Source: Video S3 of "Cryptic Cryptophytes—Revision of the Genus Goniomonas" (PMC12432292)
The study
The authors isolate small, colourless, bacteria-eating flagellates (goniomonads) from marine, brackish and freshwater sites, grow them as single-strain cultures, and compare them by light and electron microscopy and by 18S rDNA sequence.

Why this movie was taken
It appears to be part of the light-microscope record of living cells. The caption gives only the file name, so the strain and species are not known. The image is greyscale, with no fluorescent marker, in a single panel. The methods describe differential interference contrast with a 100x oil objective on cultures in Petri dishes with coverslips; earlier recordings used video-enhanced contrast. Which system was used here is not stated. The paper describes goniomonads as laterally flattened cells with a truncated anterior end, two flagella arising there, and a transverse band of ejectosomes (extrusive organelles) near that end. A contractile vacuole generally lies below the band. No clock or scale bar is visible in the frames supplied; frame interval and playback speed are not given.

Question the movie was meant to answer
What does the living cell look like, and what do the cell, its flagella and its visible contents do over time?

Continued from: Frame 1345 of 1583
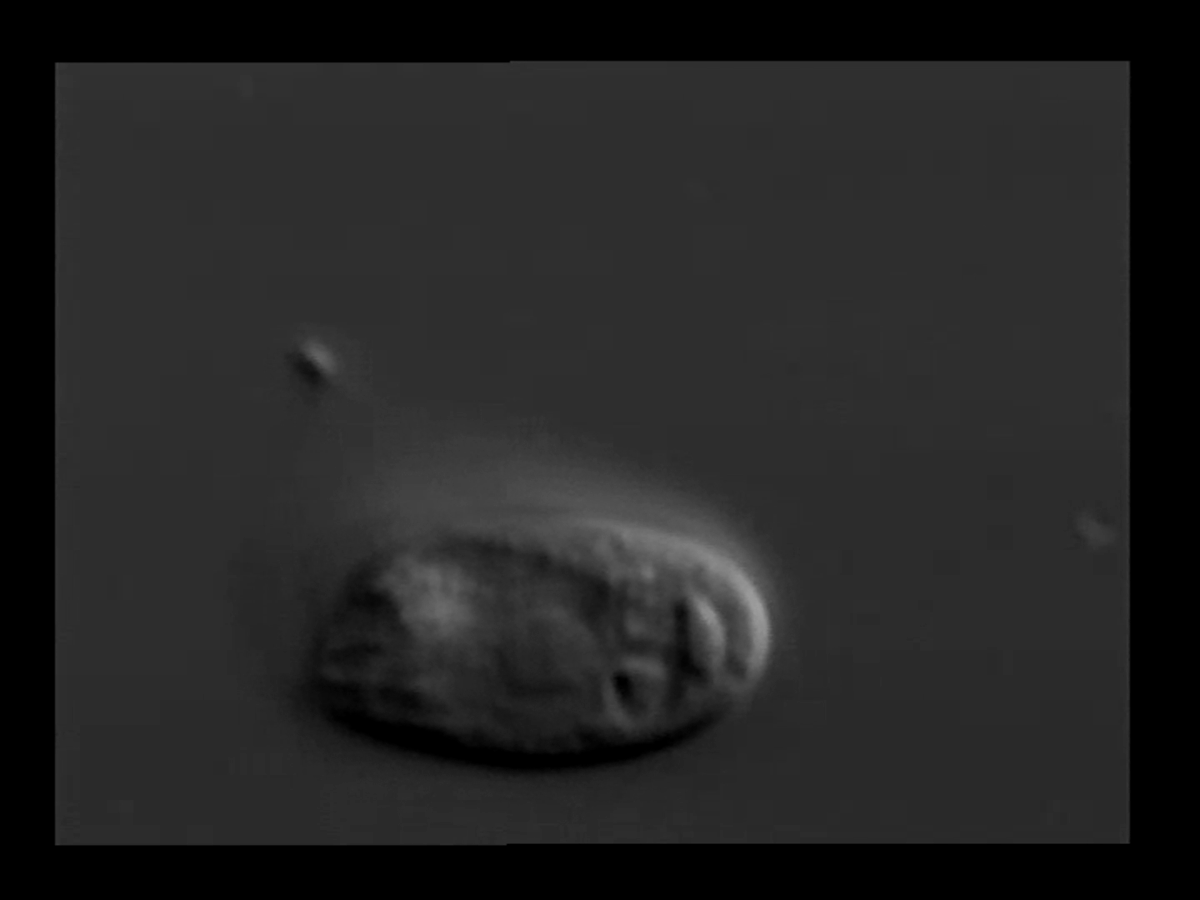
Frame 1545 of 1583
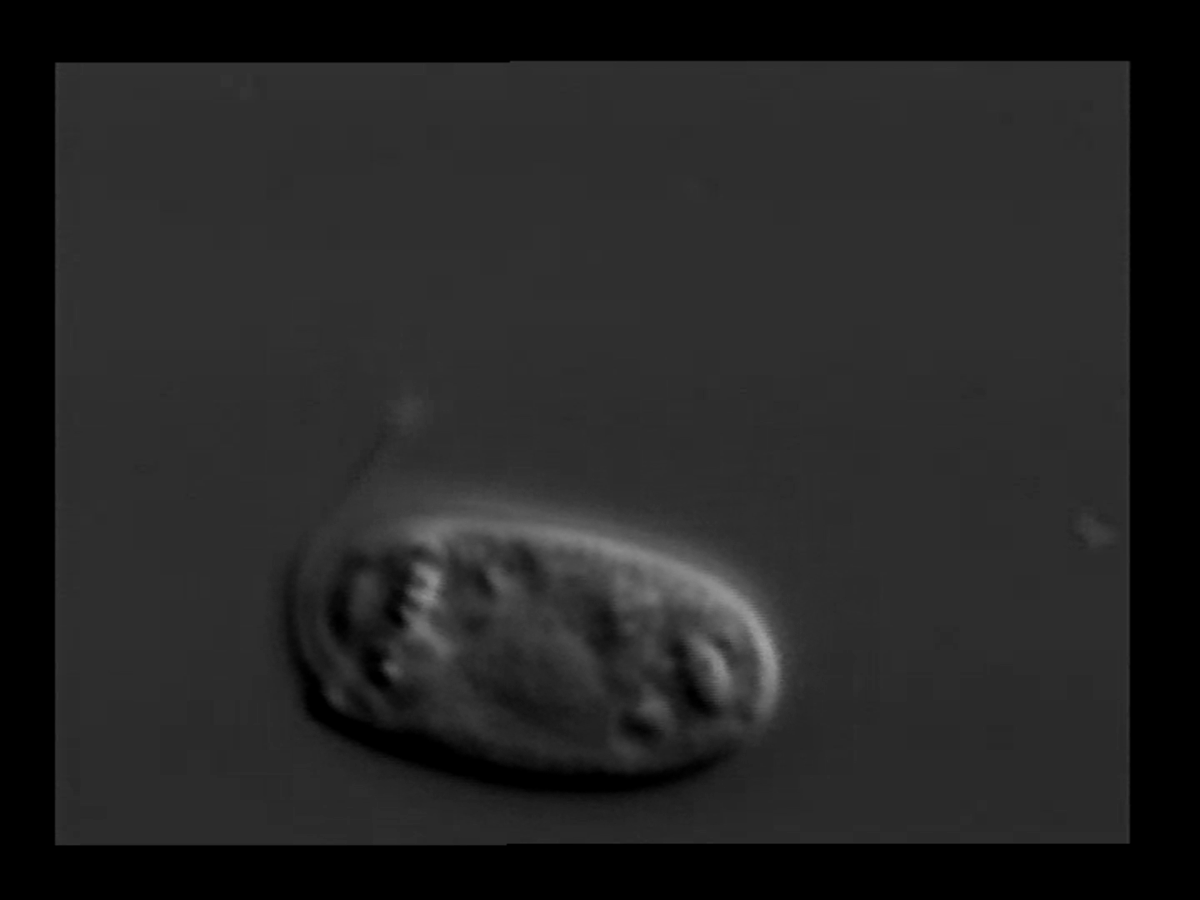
The goniomonad stays almost in place, its rear swinging only slightly, and shows no clear sign of feeding, discharge or vacuole emptying. Focus passes to a cell face, where oblique dotted rows probably mark the small surface ejectosomes, then returns through the interior. The food vacuole with its dense inclusion reappears at the same rear site and fades again as the large oval body sharpens, so both are lasting contents at different depths. The smooth mid-cell disc also returns in place, which further supports the nucleus.

The anterior band resolves from a diffuse patch into a row of distinct granules, so its large ejectosomes are still loaded. Small profiles behind it could be contractile vacuole vesicles before refilling, but no large rounded vacuole forms here, and a collapse would have been hidden by the refocusing.

The isolated spot lies nearer the cell at the deeper levels and finally joins a filament curving around the truncated end. This confirms it as a section of the long flagellum. The spot also hops back and forth within a few frames on the way, too quickly and too reversibly for the slow focal change, so the flagellum continues to flick at intervals.

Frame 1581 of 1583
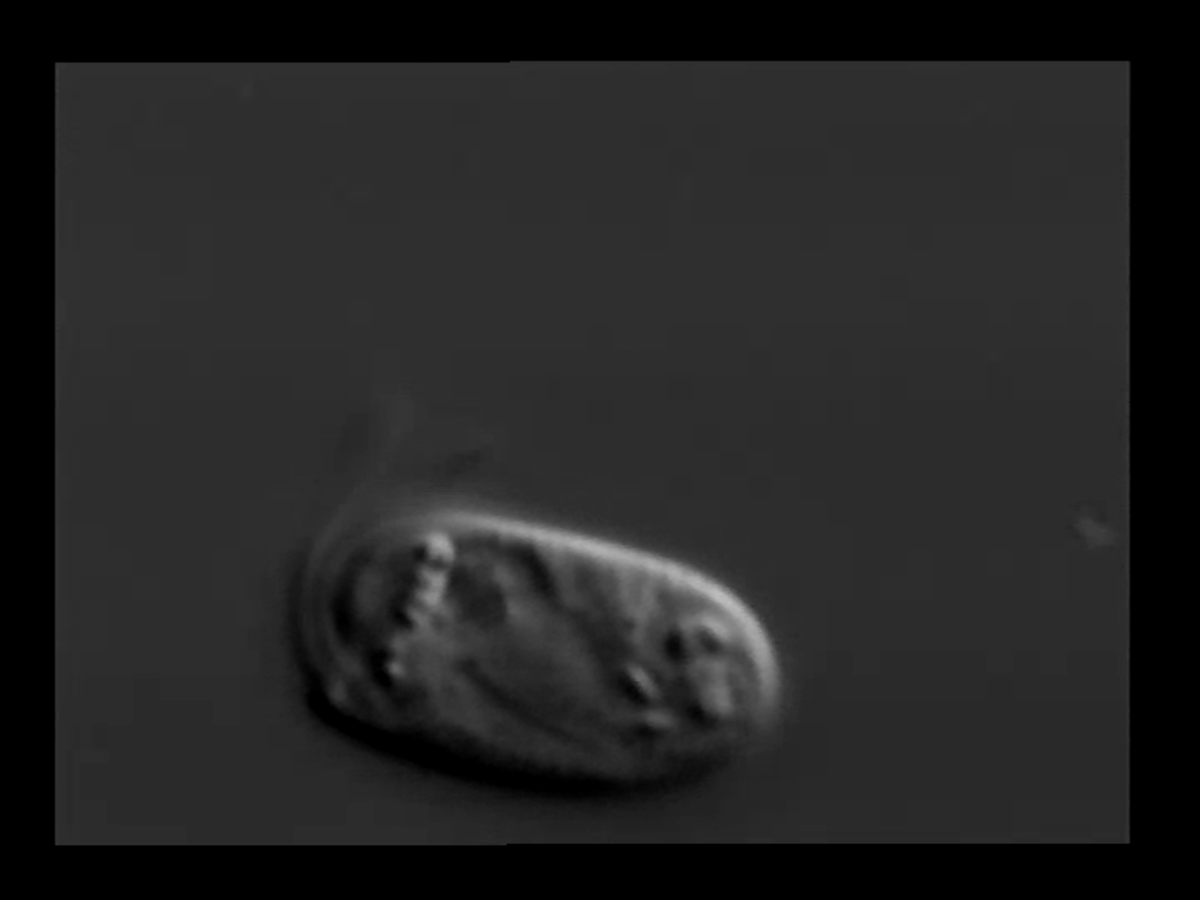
The goniomonad holds its position to the end of the record, with its large ejectosomes still loaded. Behind the intact granular band, small profiles give way to a smooth, rounded compartment, probably the contractile vacuole re-forming as vesicles merge. The rounded outline first appears while the mid-cell disc and rear oval body still look the same, so depth does not explain its beginning. Only afterwards does another level come into focus: the disc, probably the nucleus, fades, and the rear oval body resolves into several dense parts. This late shift may account for part of the compartment's final shape.

The rear bodies are probably separate food vacuoles or several prey remains in one, rather than a vacuole dividing. A thin oblique line now crosses mid-cell; it may be the nuclear margin or part of a furrow.

The long flagellum stands slightly steeper before fading, so a small movement is possible. A short streak appears beside it, probably the second flagellum entering focus; no beat can be measured.

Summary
The goniomonad is a single bacteria-eating cell with flagella and ejectosomes at its truncated front and probable food vacuoles at its rear. Frame interval is unknown, so times are frame numbers. From 1 to 257 it drifted and turned slightly. Its contractile vacuole very probably cycled: a smooth, rounded compartment behind the band shrank into small profiles (about 25–61), rounded again by 400, collapsed a second time (about 520–544) and was smooth and rounded once more by 949. The two collapses lie roughly 490 frames apart. Similar rebuilding from small profiles was seen at 1117–1253 and 1549–1581, but the collapses before these were hidden by turning or refocusing.

After a long quiet spell, one flagellum swung outward (949) and the cell turned in two bursts in the same direction (952–973), making most of a half-turn. It then drifted rear-first, pivoted slowly (1013–1117) and stayed almost in place to 1581. The ejectosome band remained loaded whenever it was resolved. Two flagella were clearest at 1013–1117, held bent; the long one flicked intermittently at other times (28–61, 1267–1321, 1429–1498). Blurring and recovery reflected focus through an intact cell. No feeding or division was seen.

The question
The movie answers it largely. It shows the cell's form clearly: flattened body, truncated anterior, intact ejectosome band and posterior contents (1, 809, 1581). Two flagella arise at one anterior corner (809, 1013, 1117); they are mostly held in steady curves, with brief flicks, and no regular beat frequency can be given. The cell drifts, pivots and makes bursts of turning (952–973). The surface dots and probable nucleus are visible only at certain depths (357, 1345, 1545). The vacuole's second collapse, compared at matching focus with the full state before it (448, 541), and refilling that begins at steady focus (1549–1567) make cycling much likelier than a focus effect. Another goniomonad filmed for the same study empties its vacuole in the same way at steady focus. The rear bodies are probably ingested bacteria, but neither capture nor digestion was seen.

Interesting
First, the cell reorients in bursts after long quiescence, and a flagellum leaves its held arc just before the body moves (949), with no visible ejected threads. This could be a flagellar switch between holding and turning, perhaps used in feeding or escape. I am confident of the turns and fairly confident of flagellar drive. High-speed imaging at fixed focus, with gentle mechanical or prey stimuli, would test it.

Second, dots run in lengthwise rows over the cell face and bead its margins (357, 1545). They are probably small ejectosomes beneath the periplast, possibly a defence separate from the large band; I am moderately sure they lie at the surface, less sure what they are. Electron microscopy of the same strain, and induced discharge, would show.

Third, an oblique boundary behind the band is straight when the vacuole is collapsed or full of small profiles (541–809) and bowed when it is smooth and full (400, 949). It is probably the vacuole's own flank, though it may rest against a fixed structure such as a furrow wall. Fixed-plane time-lapse under changed osmolarity should alter the rate at which it bows and straightens, but would leave a furrow wall in place.

